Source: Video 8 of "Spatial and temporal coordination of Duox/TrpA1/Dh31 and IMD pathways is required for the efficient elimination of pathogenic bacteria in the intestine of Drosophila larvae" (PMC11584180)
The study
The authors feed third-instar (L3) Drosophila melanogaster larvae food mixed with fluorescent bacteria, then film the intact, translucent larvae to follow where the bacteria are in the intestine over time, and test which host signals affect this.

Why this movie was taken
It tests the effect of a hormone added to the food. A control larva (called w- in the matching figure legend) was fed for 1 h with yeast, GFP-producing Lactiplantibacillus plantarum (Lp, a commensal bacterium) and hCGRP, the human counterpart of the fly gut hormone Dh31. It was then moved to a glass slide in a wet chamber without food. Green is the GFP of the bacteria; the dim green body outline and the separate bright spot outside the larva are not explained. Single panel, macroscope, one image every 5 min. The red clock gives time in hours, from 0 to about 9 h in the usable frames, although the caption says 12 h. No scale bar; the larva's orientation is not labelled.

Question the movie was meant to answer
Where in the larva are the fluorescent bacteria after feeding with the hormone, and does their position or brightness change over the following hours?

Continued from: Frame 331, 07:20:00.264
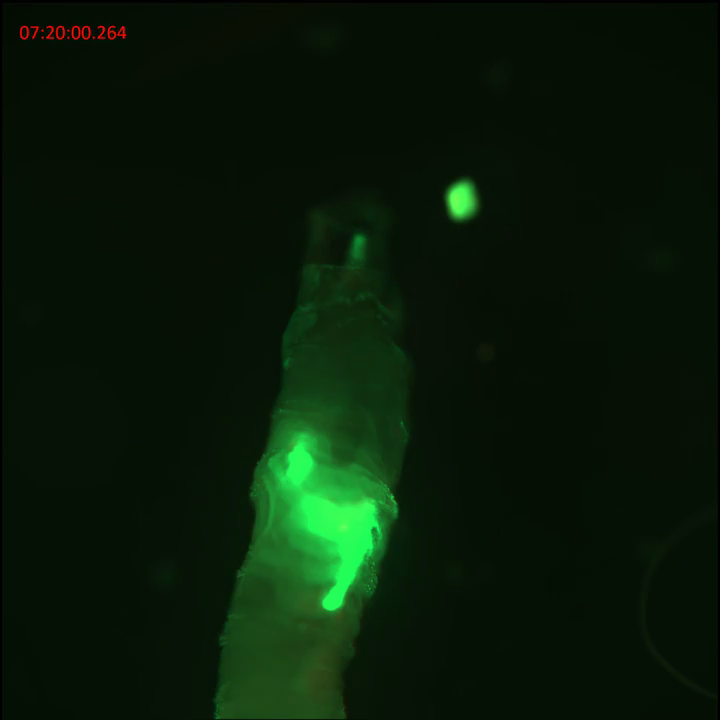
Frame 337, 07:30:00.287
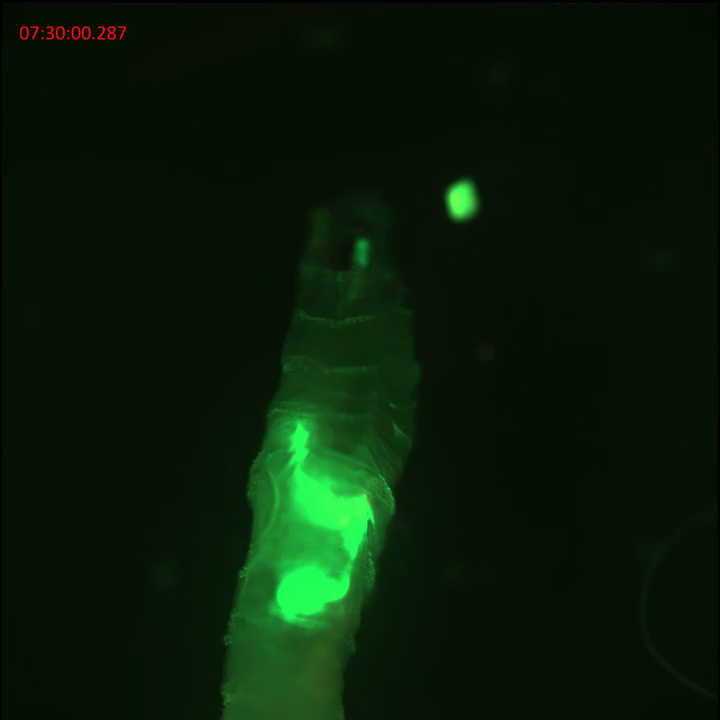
The gut now passes a substantial load of *L. plantarum* out of the original pocket and into a segment behind it. The narrow tongue's tip has become a broad, rounded bolus that bends across toward the opposite flank, while the channel feeding it has thinned to a faint neck. The nearby flank ridges have barely moved, so sliding viscera cannot explain this.

A swelling bolus behind a narrowing channel fits visceral muscle squeezing contents into a relaxed, wider part of the loop. It also weakens the idea that an already full arm merely unfolded into view, though a turning loop may contribute. The bolus reaches no closer to the tail than the tongue did, but is probably farther along the coiled lumen.

The anterior remnant is again joined to the main mass by a thin bridge, so the gap at 7:20 was not a lasting separation. The bolus's bright GFP suggests that acid has not yet strongly quenched it. Passage is partial, and waning hCGRP action remains a guess.

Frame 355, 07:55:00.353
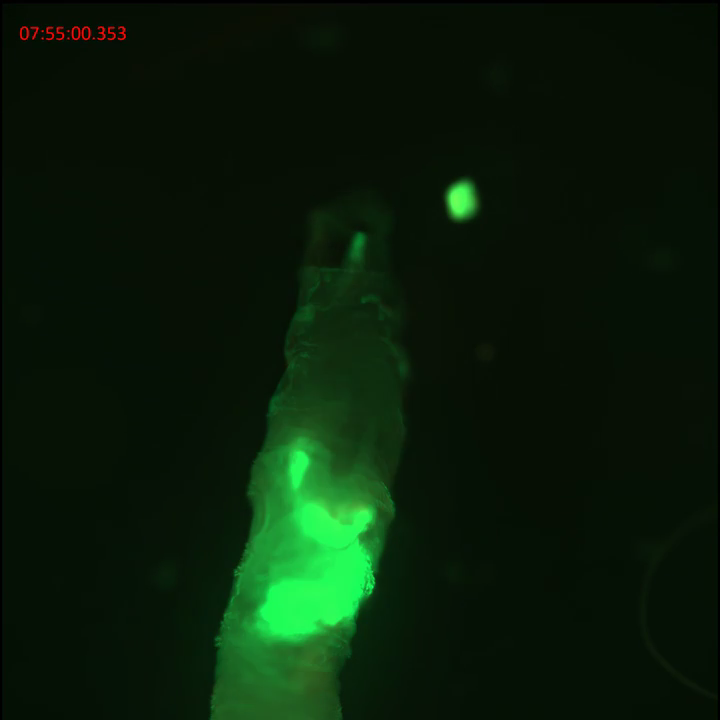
The gut keeps filling the segment behind the original pocket with *L. plantarum*, and that segment now appears to hold most of the visible load. By 7:40 the rear bolus has swollen back toward the neck, and by 7:55 it spans much of the trunk while the front pocket has shrunk to a crescent. Visceral muscle probably squeezes bacteria along the lumen, but the rear bright area grows by about three times what the front loses. Transfer alone therefore need not explain the change: densely packed bacteria may be spreading into a wider, shallower segment, or a turning loop may be bringing more of the load toward the surface. Saturation prevents a true count.

Transfer is not steady: at 7:45 the front pocket and its anterior thread look fuller again as the viscera slide forward, so contents may reflux or the loop may turn. The neck that looked thin at 7:30 has since widened, so it was not a lasting constriction. The anterior remnant is again nearly cut off, perhaps by intermittent squeezing.

The bolus's rear end advances only slightly, about as far as the viscera slide tailward, and no GFP mass lies beyond it. The segment is filling rather than emptying onward, perhaps against a second narrowing.

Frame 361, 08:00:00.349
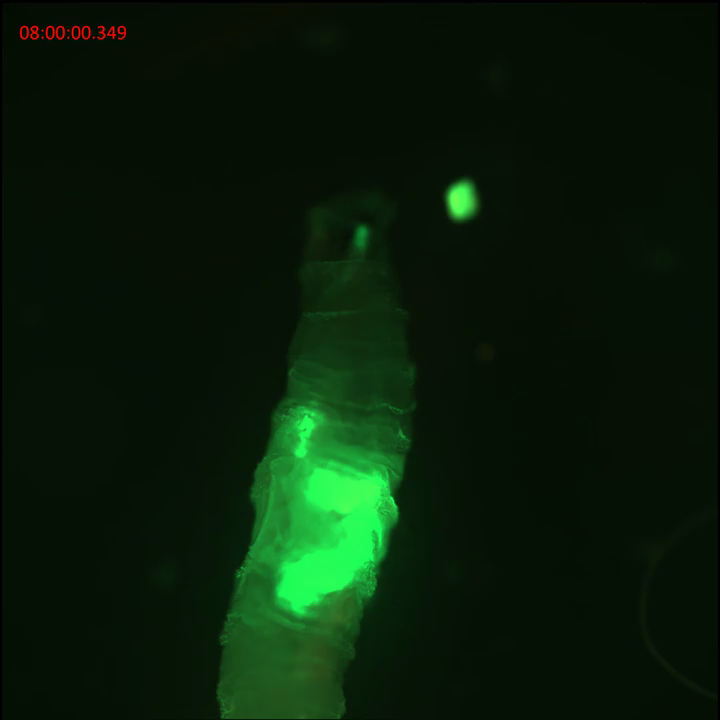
The gut slides forward within the body wall, and its *L. plantarum* load looks more evenly shared between the two connected pockets. The anterior remnant, front pocket and rear bolus all move toward the head, while the flank bumps beside them stay almost in place. The front segments smooth out and the mouth spot advances slightly, so body-wall or foregut movement is probably pulling the viscera.

The front pocket has regained a blocky shape as the rear bolus narrows. Because the front pocket also looked fuller during the forward slide at 7:45, contents may slosh back through the open neck, or the loop may turn with each slide. The apparent emptying of the front pocket at 7:55 was therefore at least partly reversible.

The anterior remnant looks broken up beneath sharper cuticle texture, so this need not mean the bacteria have dispersed. No GFP mass lies beyond the bolus, where a reddish region is now clearer, so onward passage is still not evident.

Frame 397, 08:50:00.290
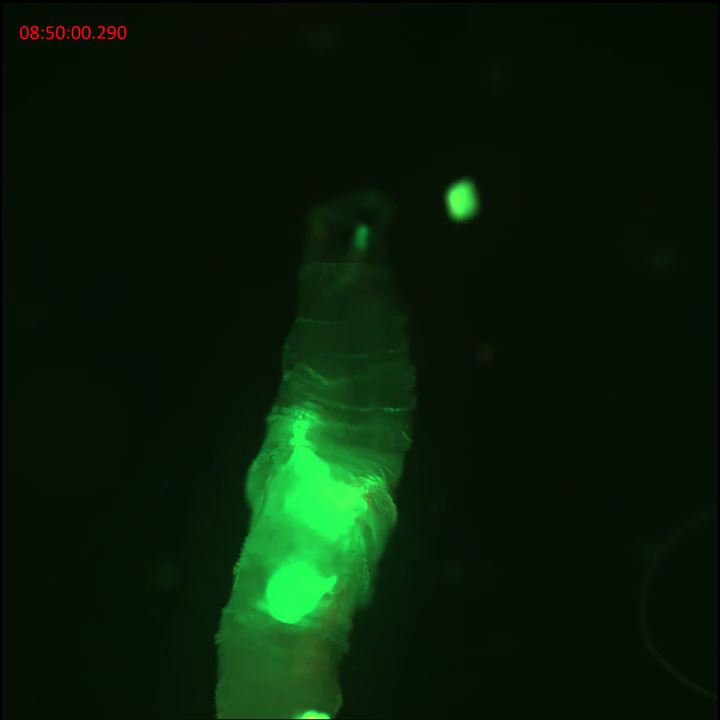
The gut is shuttling *L. plantarum* between its two pockets and intermittently closing the channel between them. The rear bolus fills broadly at 8:10. By 8:20 it has rounded up with a short point aimed at the emptied neck, and the front pocket has grown. The channel refills at 8:25, thins at 8:35, thickens at 8:40, and by 8:50 has lost its bright core, leaving a compact round bolus behind a gap.

Visceral muscle probably squeezes this neck, pushing its contents both ways. The front mass spreads forward and stays joined to the anterior remnant from 8:25, which suggests reflux. The loop could instead have rolled the neck deeper, since haze persists along that flank.

The bolus's rear end hardly advances, so this looks more like two-way exchange than continued tailward transfer. The separation may be temporary, as at 8:20. A bright signal returns at the posterior edge of the field at 8:50, now strong in red and GFP channels together, whereas the bacterial mass is almost dark in red; the tail or its spiracles are again more likely than bacteria in the hindgut.

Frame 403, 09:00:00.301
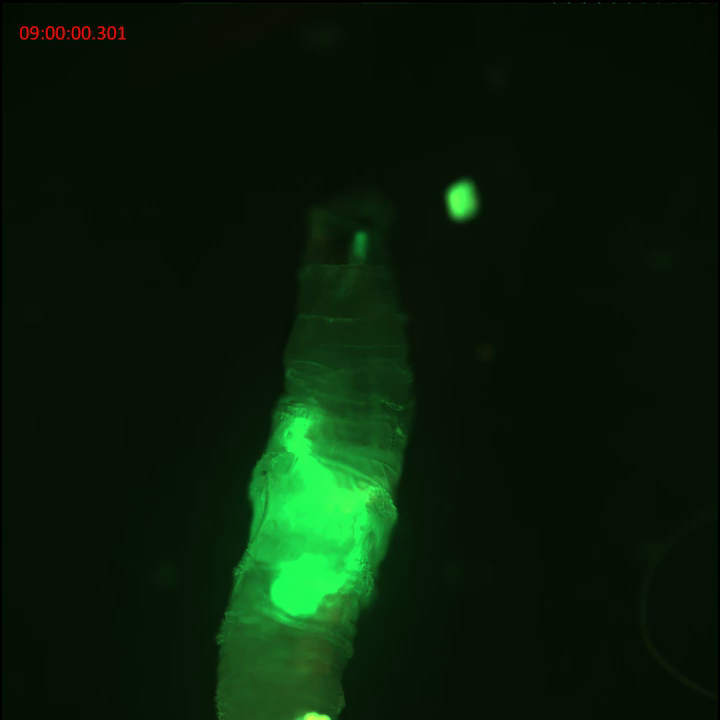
The gut reopens or refills the channel between its two pockets, so the separation at 8:50 was temporary, as suspected. By 9:00 the rear bolus has lost its round outline, and the short point on it has become a broad arm reaching the flank. There a patchy GFP strip runs forward to the front mass, although rough cuticle scattering light may exaggerate this link. The neck muscle has probably relaxed, letting *L. plantarum* spread back into it, though a rolling loop could also bring a deeper channel into view.

The front mass and anterior remnant look larger and more broadly joined, while the bolus's rear end has drawn slightly forward. This supports two-way exchange within a confined region rather than steady passage. Nine hours after transfer, roughly two thirds of the bright GFP area still lies in and around the original pocket, but the bolus sits about three quarters of the way along the visible trunk. Its gut segment is uncertain, because in intact larvae the folded posterior midgut lies close to the anterior and acidic regions (PMC4890030). The signal at the posterior edge persists and is as strong in red as before, so it is more likely tail than bacteria. This movie alone cannot credit hCGRP with the retention, but in the study's untreated *L. plantarum* larva (Video 4) the same anterior loop is almost empty within roughly two hours.

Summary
The larval gut is a muscle-wrapped tube in which visceral muscle normally moves swallowed bacteria tailward; in other work, Dh31-producing cells are needed for peristalsis at the narrow, valve-like junction between anterior and middle midgut (PMC2933646). Here the gut held GFP-producing *L. plantarum* in one loop, probably anterior midgut. The bacteria formed a hooked mass at 0 h, became compact by 20 min, and stayed in that pocket for about six hours. Meanwhile the larva bent and the viscera slid within the body wall, so many apparent displacements were not luminal transport.

From 6:00 to 6:25 a lobe came and went at the rear of the mass, and by 7:00 a curved arm had filled. Between 7:15 and 7:30 a tongue extended well behind the pocket and swelled into a bolus, while the nearby body wall barely moved. Visceral muscle probably squeezed contents through a neck. Until 9:00 the bacteria apparently moved both ways between connected pockets. The bolus hardly advanced further, and no separate GFP mass was seen behind it within the visible trunk.

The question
The movie answers position well and brightness partly. After feeding with hCGRP, nearly all visible bacteria lie in one loop, probably anterior midgut (0 h), and remain there at 1:45 and 5:20. At 7:30 and 9:00 they also occupy a connected segment behind it, about three quarters along the visible trunk; its identity is uncertain. The study's untreated *L. plantarum* larva (Video 4) behaves differently: its anterior loop is almost empty within roughly two hours, and GFP shines in the posterior trunk until the end. This contrast fits hormone-driven retention, but it compares one larva with one.

The saturated core shrinks by nearly half between 1:00 and 6:00, while the bright spot outside the larva dims by only about a tenth, then nearly triples from 5:20 to 9:00. Clipping hides what happens inside the core, so neither change counts bacteria. A flash at the rear edge of the field (2:20 to 9:00) is bright in red, unlike the bacteria, and is probably tail. Bacteria dimmed by acid or beyond the field could still be missed.

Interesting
1. Confinement loosens after about six hours. The hormone signal may wane, or starvation, confinement or a turning loop may be responsible. The change is clear; its cause is a guess. Re-dosing hCGRP, varying its dose and filming Dh31-receptor mutants would test this.

2. Bacteria seem to move both ways through a neck that intermittently closes (8:20–9:00). It could be the junction valve, or local mixing between two contracting zones. Confidence is moderate, because a rolling loop would look similar. Faster imaging with labelled visceral muscle and inert fluorescent beads could separate these.

3. The bright area grows by about three quarters in only 35 min (7:20–7:55), although no food was supplied. That is probably too fast for multiplication alone, so the same load spreading into a wider, shallower layer is likelier; slower growth over the last hours remains possible. Unsaturated imaging, colony counts from dissected gut regions and feeding non-dividing GFP bacteria would distinguish growth from spreading.

